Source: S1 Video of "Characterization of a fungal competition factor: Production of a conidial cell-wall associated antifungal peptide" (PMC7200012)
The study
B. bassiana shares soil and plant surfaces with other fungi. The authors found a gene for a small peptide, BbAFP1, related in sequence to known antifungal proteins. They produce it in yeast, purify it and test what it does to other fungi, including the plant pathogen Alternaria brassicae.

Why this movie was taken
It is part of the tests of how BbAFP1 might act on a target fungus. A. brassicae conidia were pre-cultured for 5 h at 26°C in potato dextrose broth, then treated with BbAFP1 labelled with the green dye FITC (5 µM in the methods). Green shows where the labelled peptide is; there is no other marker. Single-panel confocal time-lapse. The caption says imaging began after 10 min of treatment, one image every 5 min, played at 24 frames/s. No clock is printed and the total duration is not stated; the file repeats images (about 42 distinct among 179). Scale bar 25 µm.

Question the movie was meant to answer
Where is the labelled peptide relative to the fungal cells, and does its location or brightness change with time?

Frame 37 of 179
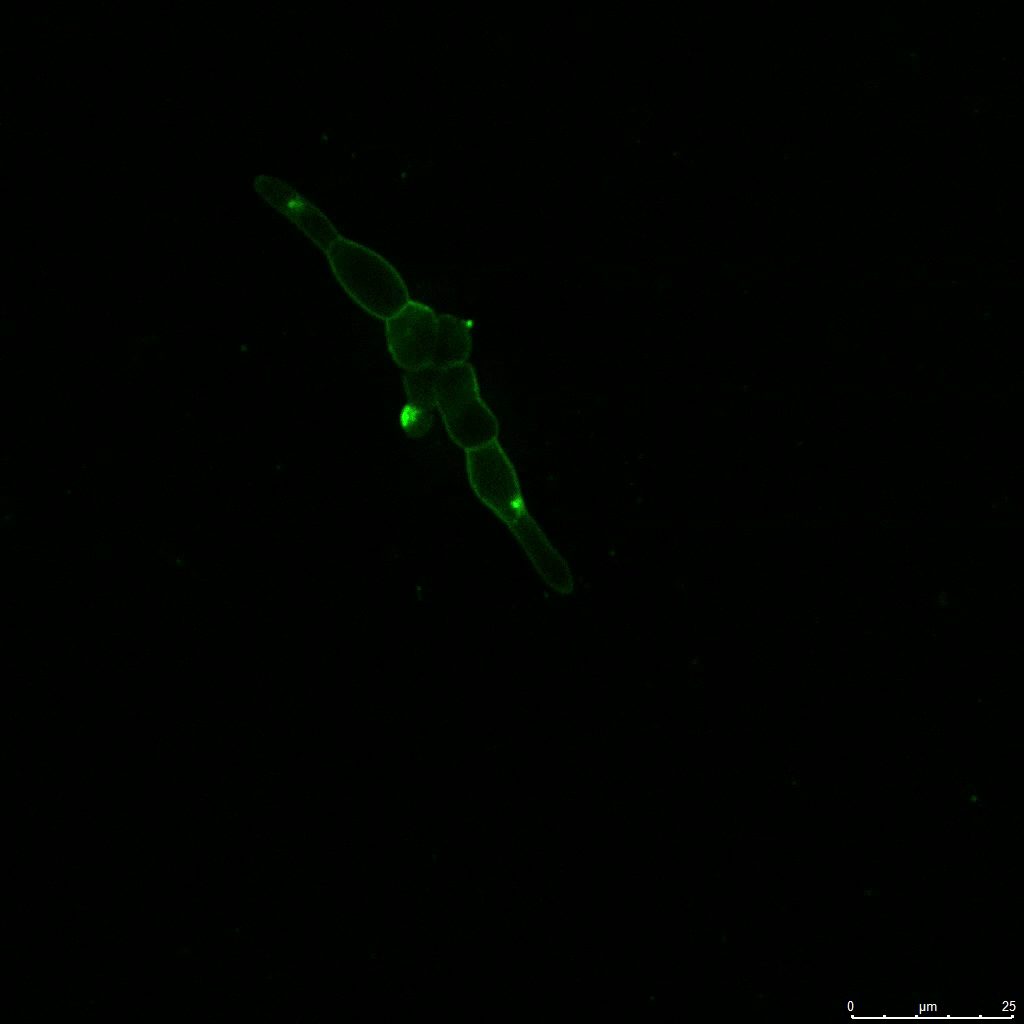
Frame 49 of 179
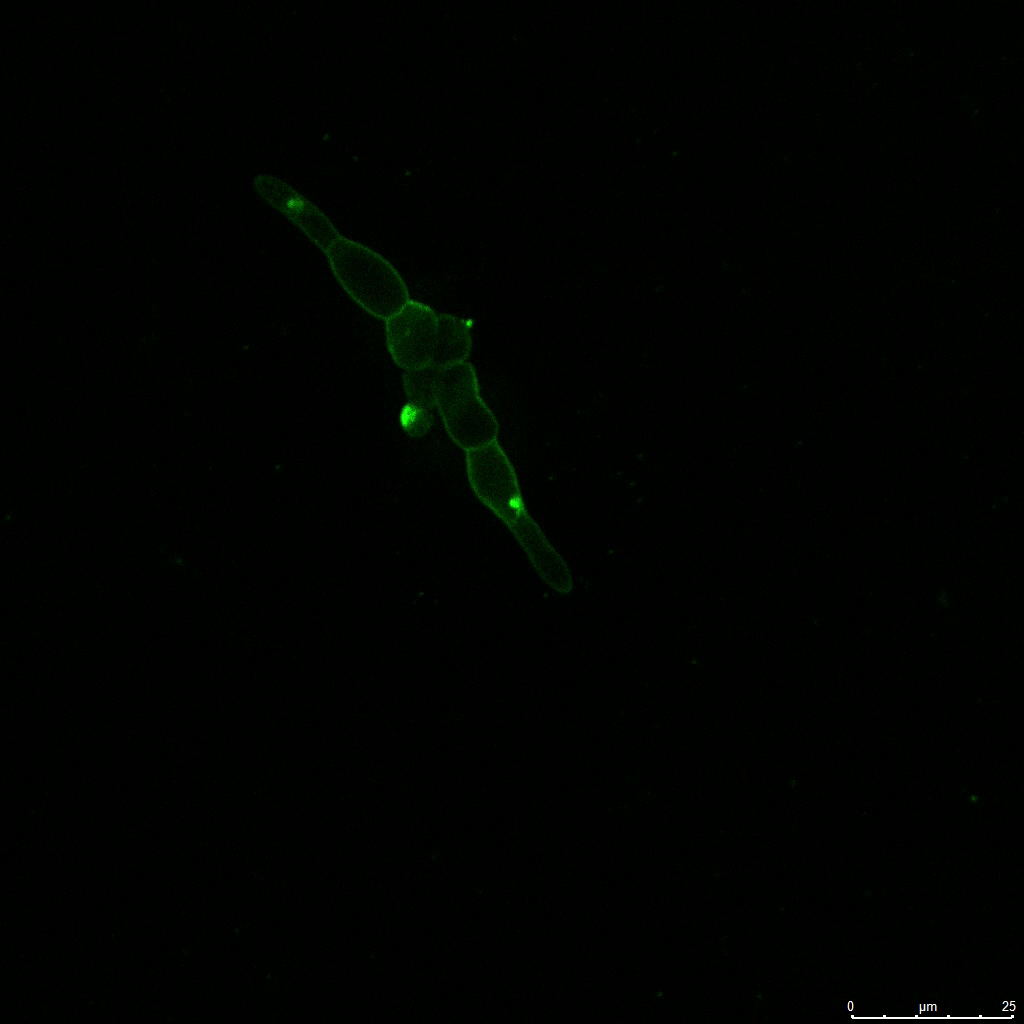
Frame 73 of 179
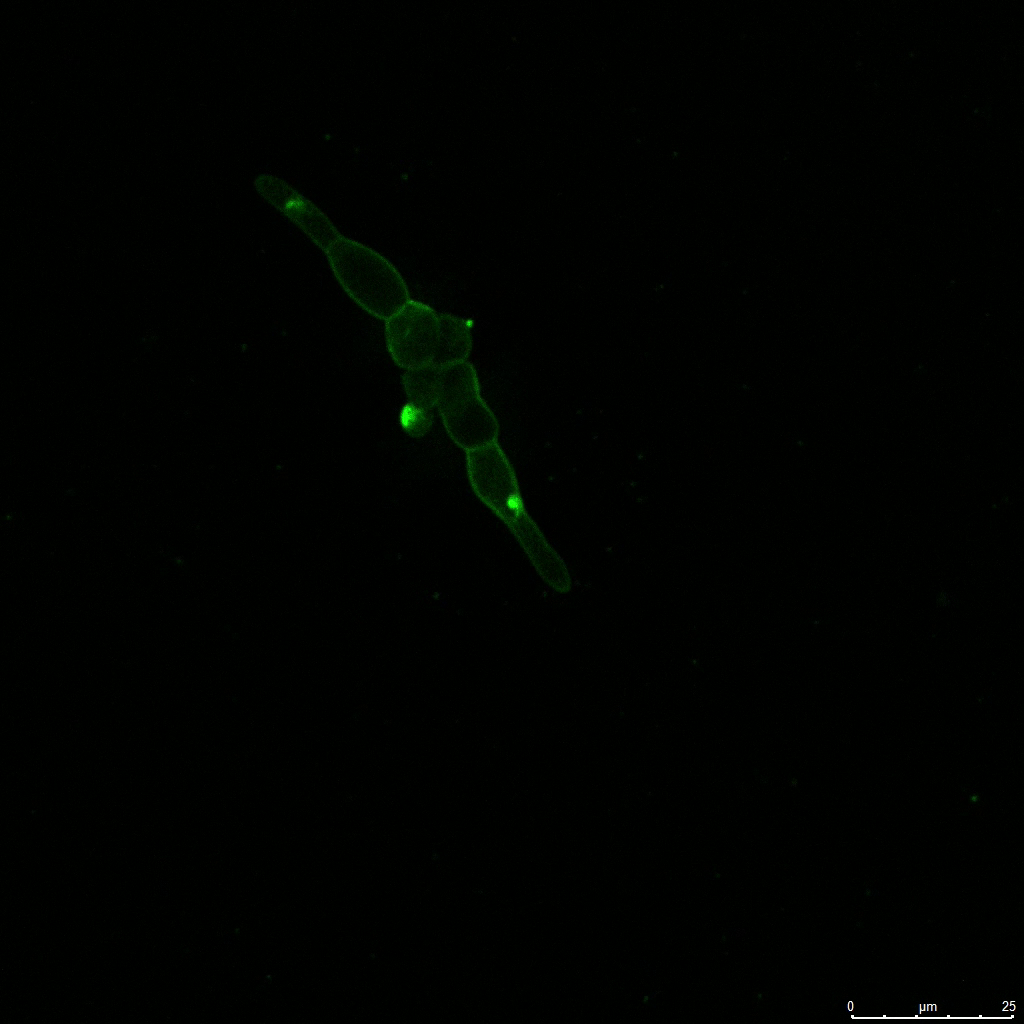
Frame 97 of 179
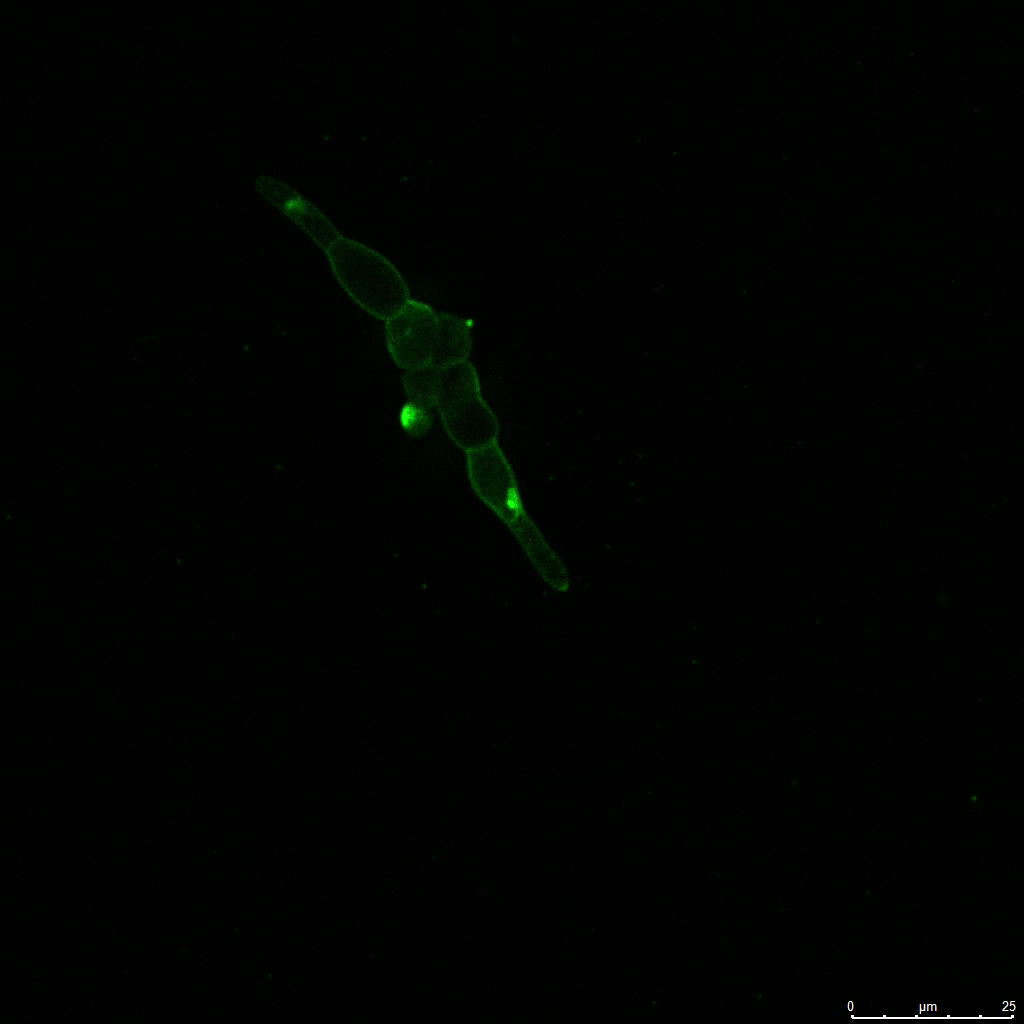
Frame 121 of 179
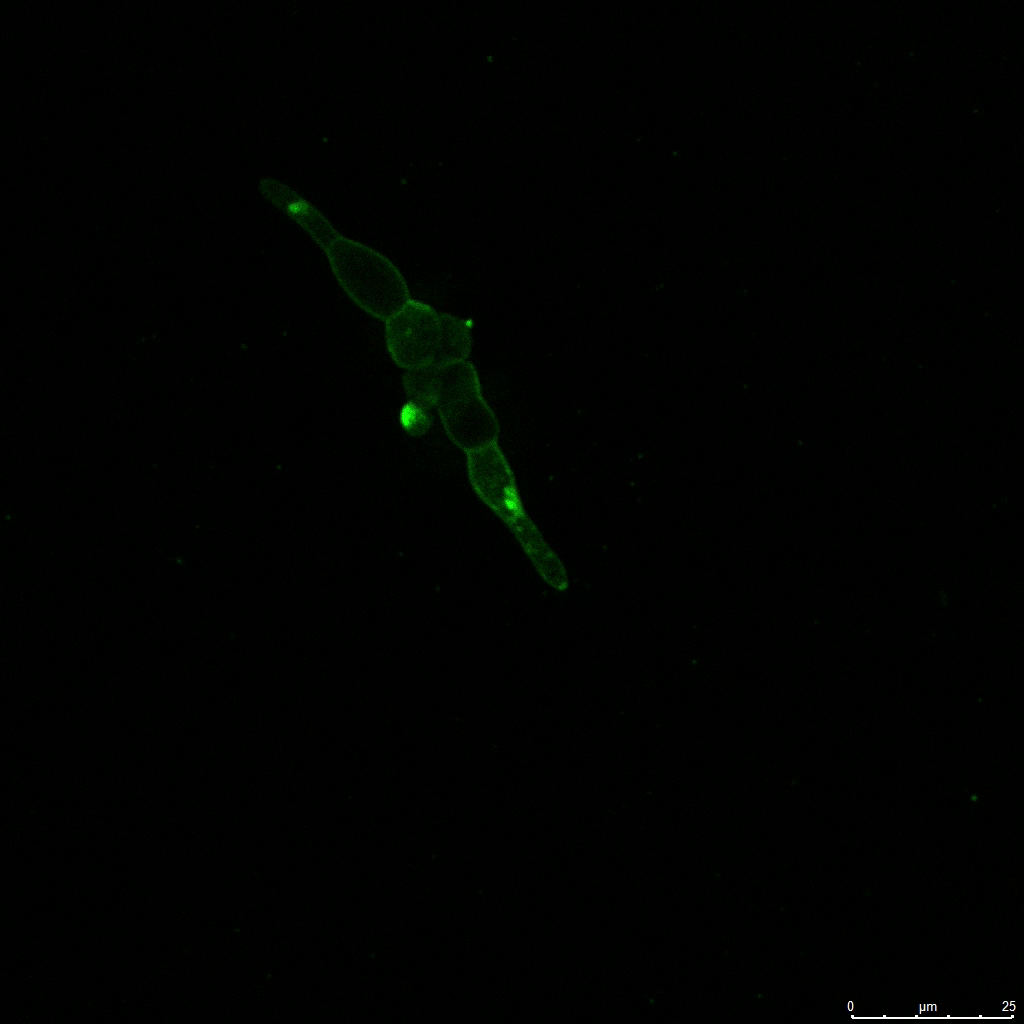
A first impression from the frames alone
One focal peptide body matures for about half an hour before the surrounding cell fills, then breaks up as the cell fills. Seen: an envelope-adjacent deposit rounds up inside the swollen compartment, gains a dimmer neighbouring zone (frames 65-75), becomes an elongated body with a second lobe (frames 89-104), then loses its crisp edge and fragments while label spreads through the tube and compartment (frames 109-144). The rest of the cell stays dim during most of this growth. Inference: the body could be an entry site, a peptide-loaded vacuole or endosome that later ruptures, or an extracellular pocket between wall and a membrane invagination. The last option would fit the persistent streak linking it to the envelope, and would mean the peptide is not yet inside the cytoplasm. The order of events is clear, but cause is not, because a comparable deposit in the opposite tube has not led to filling by the end.

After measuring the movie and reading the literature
Peptide spot grows before one cell fills
In one compartment of one germinating fungal spore, a labelled antifungal peptide built up for about half an hour in a growing spot against the cell edge before a grainy signal spread through that compartment, but two other growing spots in the same movie were not followed by such filling.

What cannot be settled comes first. No membrane, vacuole or dead-cell marker was imaged in this cell, there is one plane, and sampling is 5 min. Whether filling spreads out from the spot was tested and not found. The claim kept is about order only, in 1 of 1 filled compartment-plus-tube.

The labelled peptide coats the germling's envelope. Where the lower swollen compartment narrows into its germ tube, a brighter deposit is present from the first image. The movie holds only 15 real images, each repeated 12 times, so it spans about 10 to 80 min at the captioned interval, and the reader's finer steps are compression updates.

From about 25 to 50 min the deposit doubles in area (2.96 to 5.81 um2), bulges inward and gains a second lobe. Most of the interior stays nearly level until about 45 min, then rises: mid tube, distal tube, tip and opposite side by 50 min, compartment centre at 60 min. The neighbouring swollen compartment never fills, and drift is under one pixel, so focus or gain changes are not the whole story.

Several measurements go against the reader's story. The body does not empty: its core shrinks, but total signal there keeps rising and the core survives. The zone beside the body rises later than the tip and mid tube, and the tip was creeping up earlier. Two other foci, in the opposite tube and on a bystander cell, also grow without being followed by filling, so 1 of 3 growing foci is followed by it. The compartment was already narrowing before it filled.

Fig 3A gives mixed support: one tube has a tip spot at 10 min and is filled by 20 min, but the conidial cell and the upper tube fill with no obvious earlier spot. Fig 3D shows propidium iodide excluded at 10 min and inside at 60 min, in other cells.

The best reading is a restricted site of peptide accumulation beside the membrane, with a link to filling unproven. A coincidental deposit, a vacuole or endosome, or a wall-side pocket remain open; the last is possible because the peptide binds chitin and zymosan and azoles induce invaginating wall patches in Aspergillus.

The paper reports surface label, then internal label, and does not comment on the spot in the passages read. MtDef5 in Neurospora shows the same order with similar timing, and histatin-5 a faster version in Candida. What is left as new is a single case in a fungal antifungal protein and Alternaria.

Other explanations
1. Bystander deposit; filling follows general membrane failure (0.2). For: 2 of 3 foci grow without filling; two Fig 3A regions fill without an obvious prior spot; DiSC3(5) change within minutes (Fig 3B); no gradient from the body. Against: the filled unit in S1 and one in Fig 3A do have a prior spot.
2. Peptide-loaded vacuole or endosome that later leaks (0.2). For: rounds up and grows; known for PAF26, MtDef5. Against: wall-apposed and bright from the first image, persistent streak, integrated signal never drops, core persists. No vacuole marker.
3. Extracellular pocket or wall-carbohydrate patch invaginating the membrane (0.15). For: inward growth about 0.8 um with outer side at the edge; BbAFP1 binds chitin and zymosan (Figs 4B, 5C); azole-patch precedent. Against: no wall stain, no z-stack; a surface deposit in projection would look similar.
4. Focus, bleaching or codec artefact: rejected as the whole story (drift under 1 px, control lumen falls, change spans many independent images), but the codec does create the apparent sub-5-min steps. Local focus change of the shrinking cell cannot be fully excluded in one plane.

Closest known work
Nearest: PMC5700942 (opened): MtDef5 gathers at specific surface sites on Neurospora crassa germlings within 10 min, enters from them after about 30 min, fills by 2 h; FM4-64 marks the sites; one or more per cell. Same order and similar timing. Left as new: only the peptide family (fungal AFP) and the target (Alternaria), in one compartment, with entry at the site not shown.
PMC2568956 (opened): FITC-histatin-5 makes a single site per Candida cell, PI enters there, cytoplasm fills. Differs: seconds to minutes; breach shown.
PMC3549957 (opened): PAF26 in germlings fills growing vacuoles over 14-30 min, then cytoplasm at death. Differs: synthetic hexapeptide, spherical vacuoles.
PMC13207606 (opened): related BbroAFP in Botrytis gathers at tips and septa, then enters with PI in 5-10 min; no growing body in passages read.
PMC11637438 (opened): NCR13 gathers on surface, later intracellular foci.
PMC6078979 (opened): azoles induce chitin/glucan patches invaginating the membrane up to 3 um before rupture; no peptide.

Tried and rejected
Fine time course between held frames: codec refinement. First measurement of opposite deposit and bystander used wrong coordinates (the 'opp tube' picture in a check also missed it), redone in a check. Body discharge into the cell: rejected, integrated signal rises throughout. Filling spreading out from the body: tested, not found. Cell area for images 1-2 in a check is unreliable, tube end under threshold. Other movies as controls for the body: different dye.

